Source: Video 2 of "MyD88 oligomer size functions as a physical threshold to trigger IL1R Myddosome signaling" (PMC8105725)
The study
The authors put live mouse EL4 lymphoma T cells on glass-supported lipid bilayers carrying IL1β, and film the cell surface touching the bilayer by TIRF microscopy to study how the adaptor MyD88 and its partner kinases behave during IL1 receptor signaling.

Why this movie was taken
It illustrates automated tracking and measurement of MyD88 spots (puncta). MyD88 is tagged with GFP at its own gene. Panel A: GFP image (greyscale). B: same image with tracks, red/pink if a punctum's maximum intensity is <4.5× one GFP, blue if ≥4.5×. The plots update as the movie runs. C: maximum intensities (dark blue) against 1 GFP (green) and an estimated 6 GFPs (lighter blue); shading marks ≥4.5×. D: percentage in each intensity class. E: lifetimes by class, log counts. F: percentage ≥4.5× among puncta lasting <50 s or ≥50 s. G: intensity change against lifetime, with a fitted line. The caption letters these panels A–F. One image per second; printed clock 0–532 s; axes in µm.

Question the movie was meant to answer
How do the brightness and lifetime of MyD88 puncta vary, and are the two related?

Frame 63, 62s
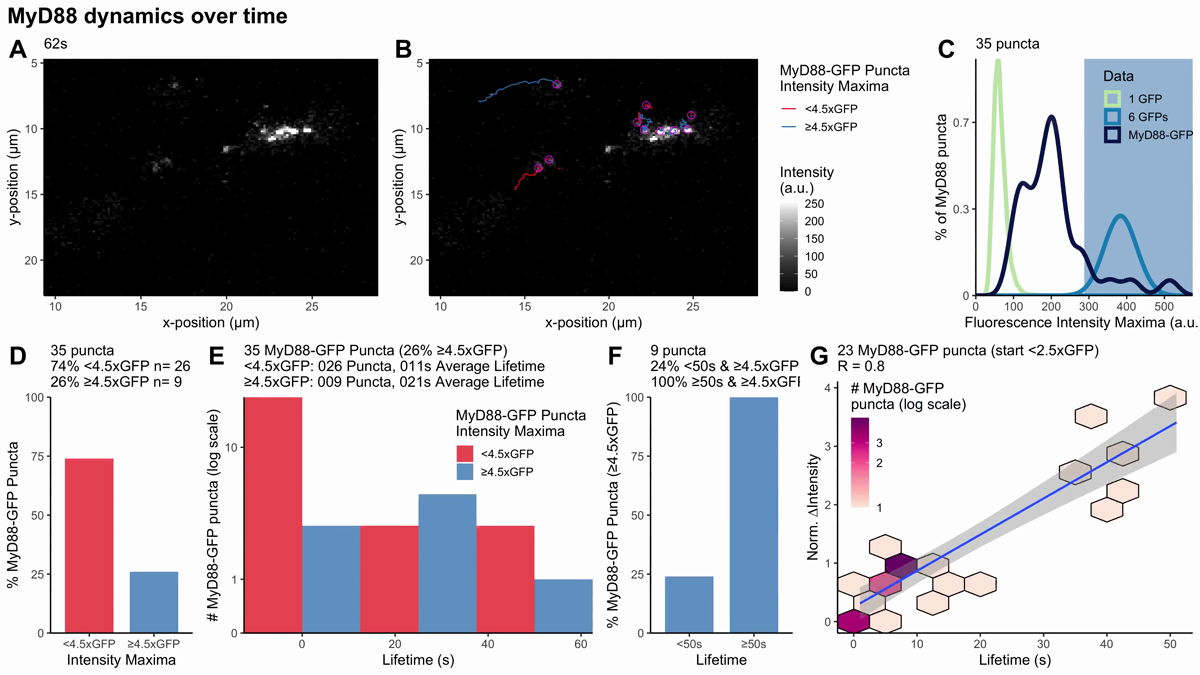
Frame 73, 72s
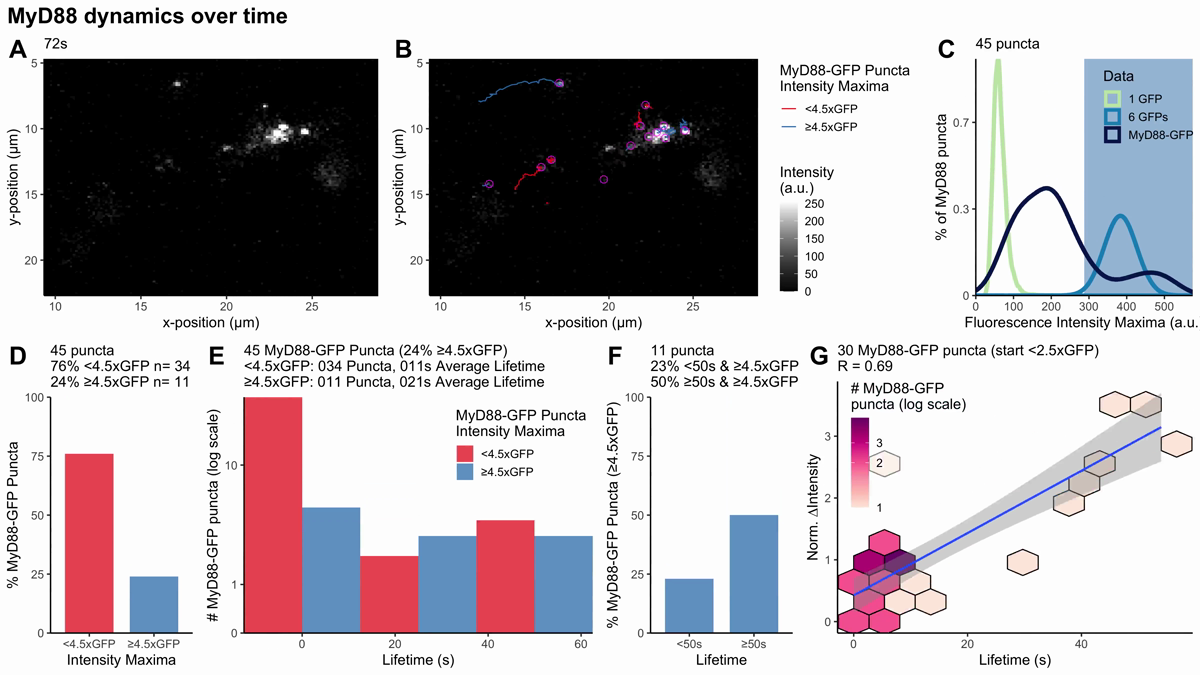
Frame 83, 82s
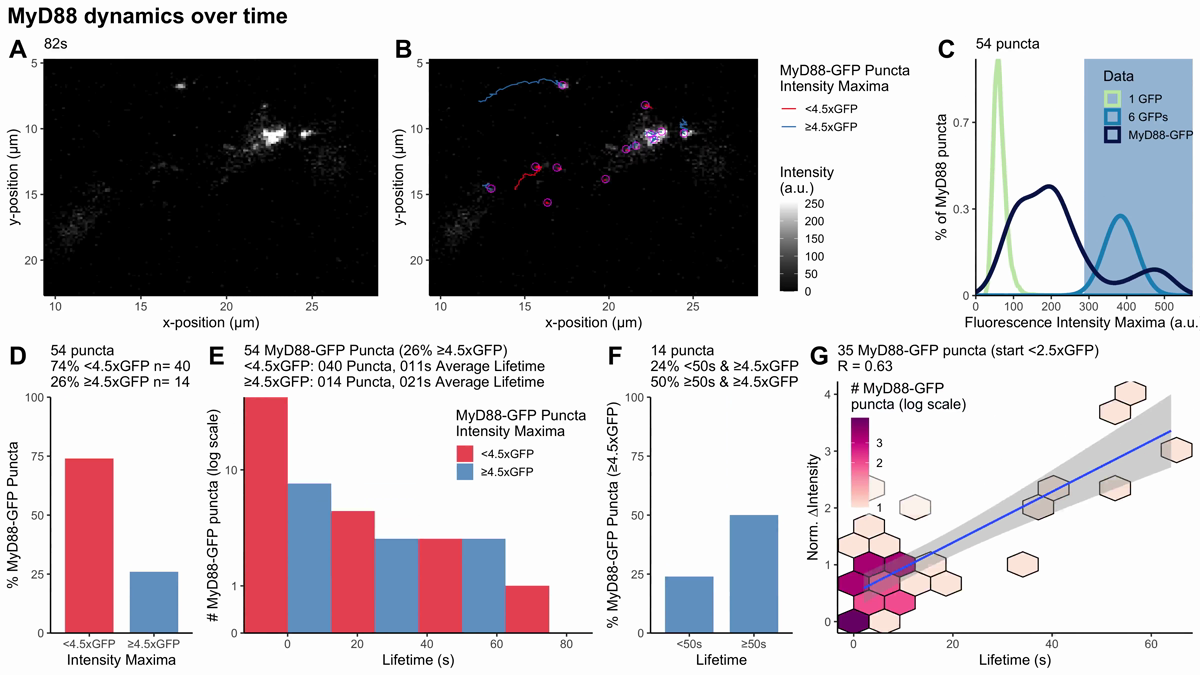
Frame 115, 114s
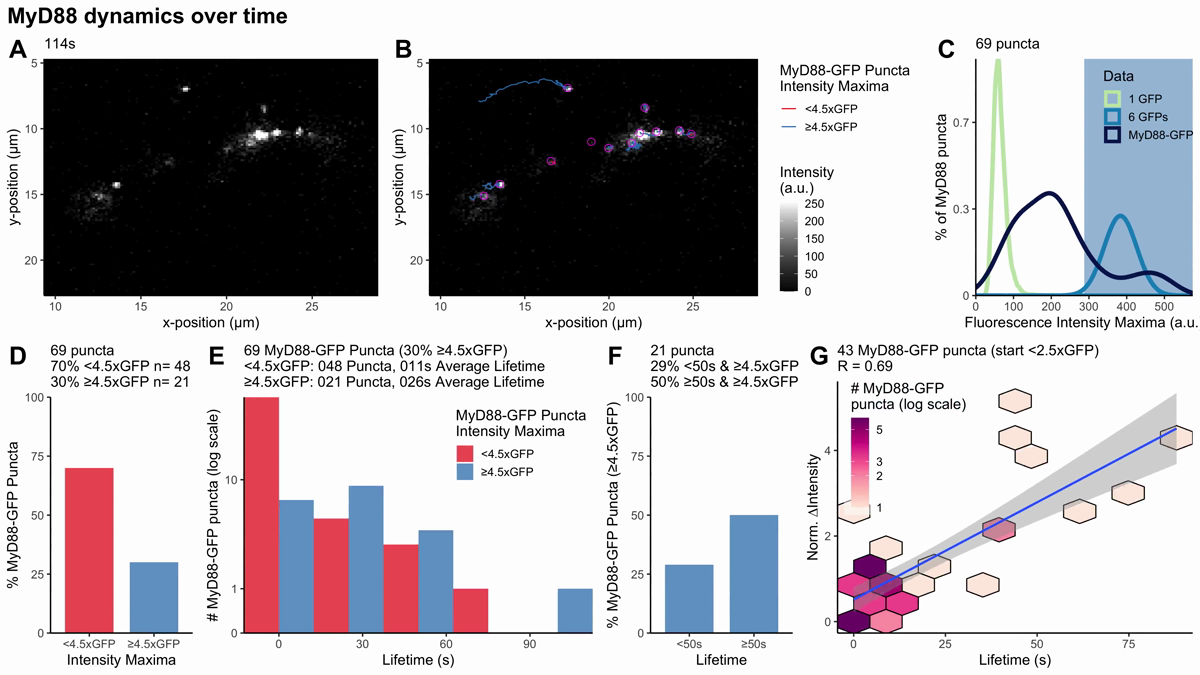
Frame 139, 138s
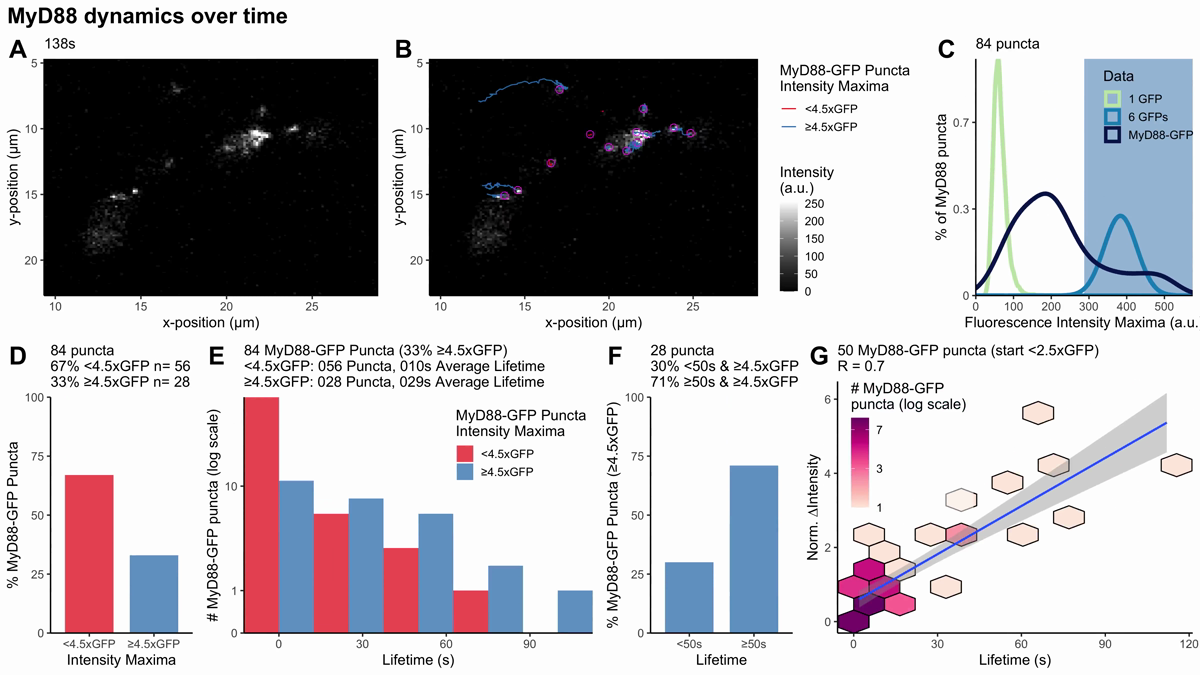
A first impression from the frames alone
New contacts show a similar 20–30 s lag between diffuse MyD88 appearing and the first tracked punctum. Seen: diffuse MyD88 appears at about 45–50, 440–447 and 500–505 s, and the first tracked puncta follow at 69, 469 and about 528 s, so the delay is about 19–30 s each time. The clustered cell's lobe spread from about 66 s and dimmed by 82 s, so it may have withdrawn before such a delay had passed. Known: receptor pairing and TIR-domain recruitment must precede death-domain stacking. Inference: the lag may time a slow step, such as building local receptor density, close membrane apposition, or nucleation itself. The patch that appeared from about 210 s overlaps a seeding burst after 209 s, so it may be an exception.

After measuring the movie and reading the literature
No fixed delay before MyD88 spots form
When a T cell opens a new patch of contact with an IL1-coated surface, the first tracked MyD88 spot followed after anything from about 5 to 57 seconds in nine patches of one movie, with only two inside 20–30 seconds, so the apparent shared lag comes from three chosen cases.

When IL1 receptors engage their ligand, diffuse MyD88 stacks into bright puncta. The first reader saw three newly opened contacts in which the first tracked punctum followed diffuse MyD88 by 20–30 s, and proposed a slow timed step.

The wider count goes against this. Of nine newly opened contacts in the movie, two had a lag of 20–30 s. The reader's three puncta do appear at 69, 469 and 528 s, with lags of 15, 28 and 30 s by one area threshold and 10–40 s across three. But the right lobe, which the reader believed withdrew too early, carries a punctum from 74 to 77 s, 7–9 s after its diffuse signal. Two other patches took about 5–12 s and two took 44–57 s. The nine average 24 s with SD 17.5 s. In the other movies, read by eye, waits were about 12 s (V3), 8–13 s (V4) and over 40 s (V1): 0 of 3 in the claimed range.

I then asked whether young contact is less able to form puncta. Births become more frequent where diffuse MyD88 is brighter. At matched brightness, contact younger than 20 s produced 0.29–0.71 of the mature rate in seven variants, with or without the dense cluster, but the bootstrap interval excluded no effect in only two of seven. Births also occurred in the first 10 s. A graded delay is possible; a silent period is not seen.

Random nucleation over a growing contact fits most of this, though four contacts waited longer than one simple rate predicts. The cause is untested: this movie shows neither ligand nor membrane, and ligand density could not be varied. The nine contacts were chosen by eye and share cells. Detection also matters: images had a broad median background removed and puncta needed three frames, and bright pixels preceded two of the reader's three tracks.

The source paper shows IL1β clusters forming before MyD88 puncta and plots puncta per cell from acquisition start. Its recruitment times begin at the MyD88 punctum. It does not measure this wait in the passages and figures opened. The nearest paper opened times the first Myddosome after TLR4 stimulation, at 80 or 370 s on average (PMC11168745). A broad delay averaging 23 s is known for LAT condensates (PMC9718779).

Verdict: the reader's punctum times are right; the shared lag is a selection from a broad spread. The young-contact deficit is a weak lead.

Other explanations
1. A shared narrow 20–30 s step (the first reader), about 0.04. For: the three chosen cases give 15–30 s. Against: 2 of 9 contacts fall in 20–30 s; four are at 5–15 s and two at 44–57 s.

2. Graded priming of new contact, through IL1β gathering or closer apposition, acting alongside random nucleation, about 0.3. For: ratios below 1 in 7 of 7 variants, still 0.44–0.60 with the dense cluster excluded; IL1β clusters precede MyD88 puncta in Fig. 2C and V1. Against: intervals include 1 in 5 of 7 variants; age is confounded with cell and place; ligand is not imaged here.

3. Detection and processing set much of the individual lag, about 0.6 as a contributor. For: a 25-pixel median background was subtracted and tracks needed at least three frames; bright pixels preceded the 469 and 528 s tracks; onset moves 5–15 s with threshold. Against: it does not easily make 7 s and 45 s contacts alike.

4. Puncta carried in from older contact, about 0.15 for single cases. For: a ring crosses into the upper-right patch at 211 s; the 69 s punctum lies at the patch's upper edge; puncta move, fuse and split. Against: most first puncta were linked as new births inside the patch.

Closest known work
Nearest: PMC11168745 (opened). Time to first Myddosome in macrophages after TLR4 stimulation: mean 80 s for LPS, 370 s for amyloid-beta. Same kind of waiting time; different receptor, and timed from stimulus delivery to the cell, not from a local contact opening.

PMC8105725 (source, opened): IL1β clusters before MyD88 puncta; puncta per cell against acquisition time; no local lag.

PMC9718779 (opened): LAT condensates in T cells follow single receptor binding with a broad delay, mean 23.2 s. Same idea; different pathway and zero point.

PMC5825206 (opened): Myddosomes within minutes of TLR4 stimulation. PMC10561168 (opened): same lab, recruitment times after the MyD88 punctum. Neither gives a local contact lag in the passages read.

PMC13012725, PMC9342958 (abstracts only): nucleation barriers in death-fold adaptors.

Left as new: nothing established; only the unproven young-contact deficit.

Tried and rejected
An age analysis without spot masking gave a false peak of births at 0–5 s, because bright spots created their own contact mask; it was replaced. Automatic segmentation merged almost all contact into one object, so patches were boxed by hand. A top-left lag of 72 s is set by the window start and was not used. Regions "midlow" (no punctum, no clean onset) and "topmid" (earlier puncta and signal) were dropped. The count-based deficit of a check looked firm, but block bootstrapping widened it to include no effect in 5 of 7 variants.

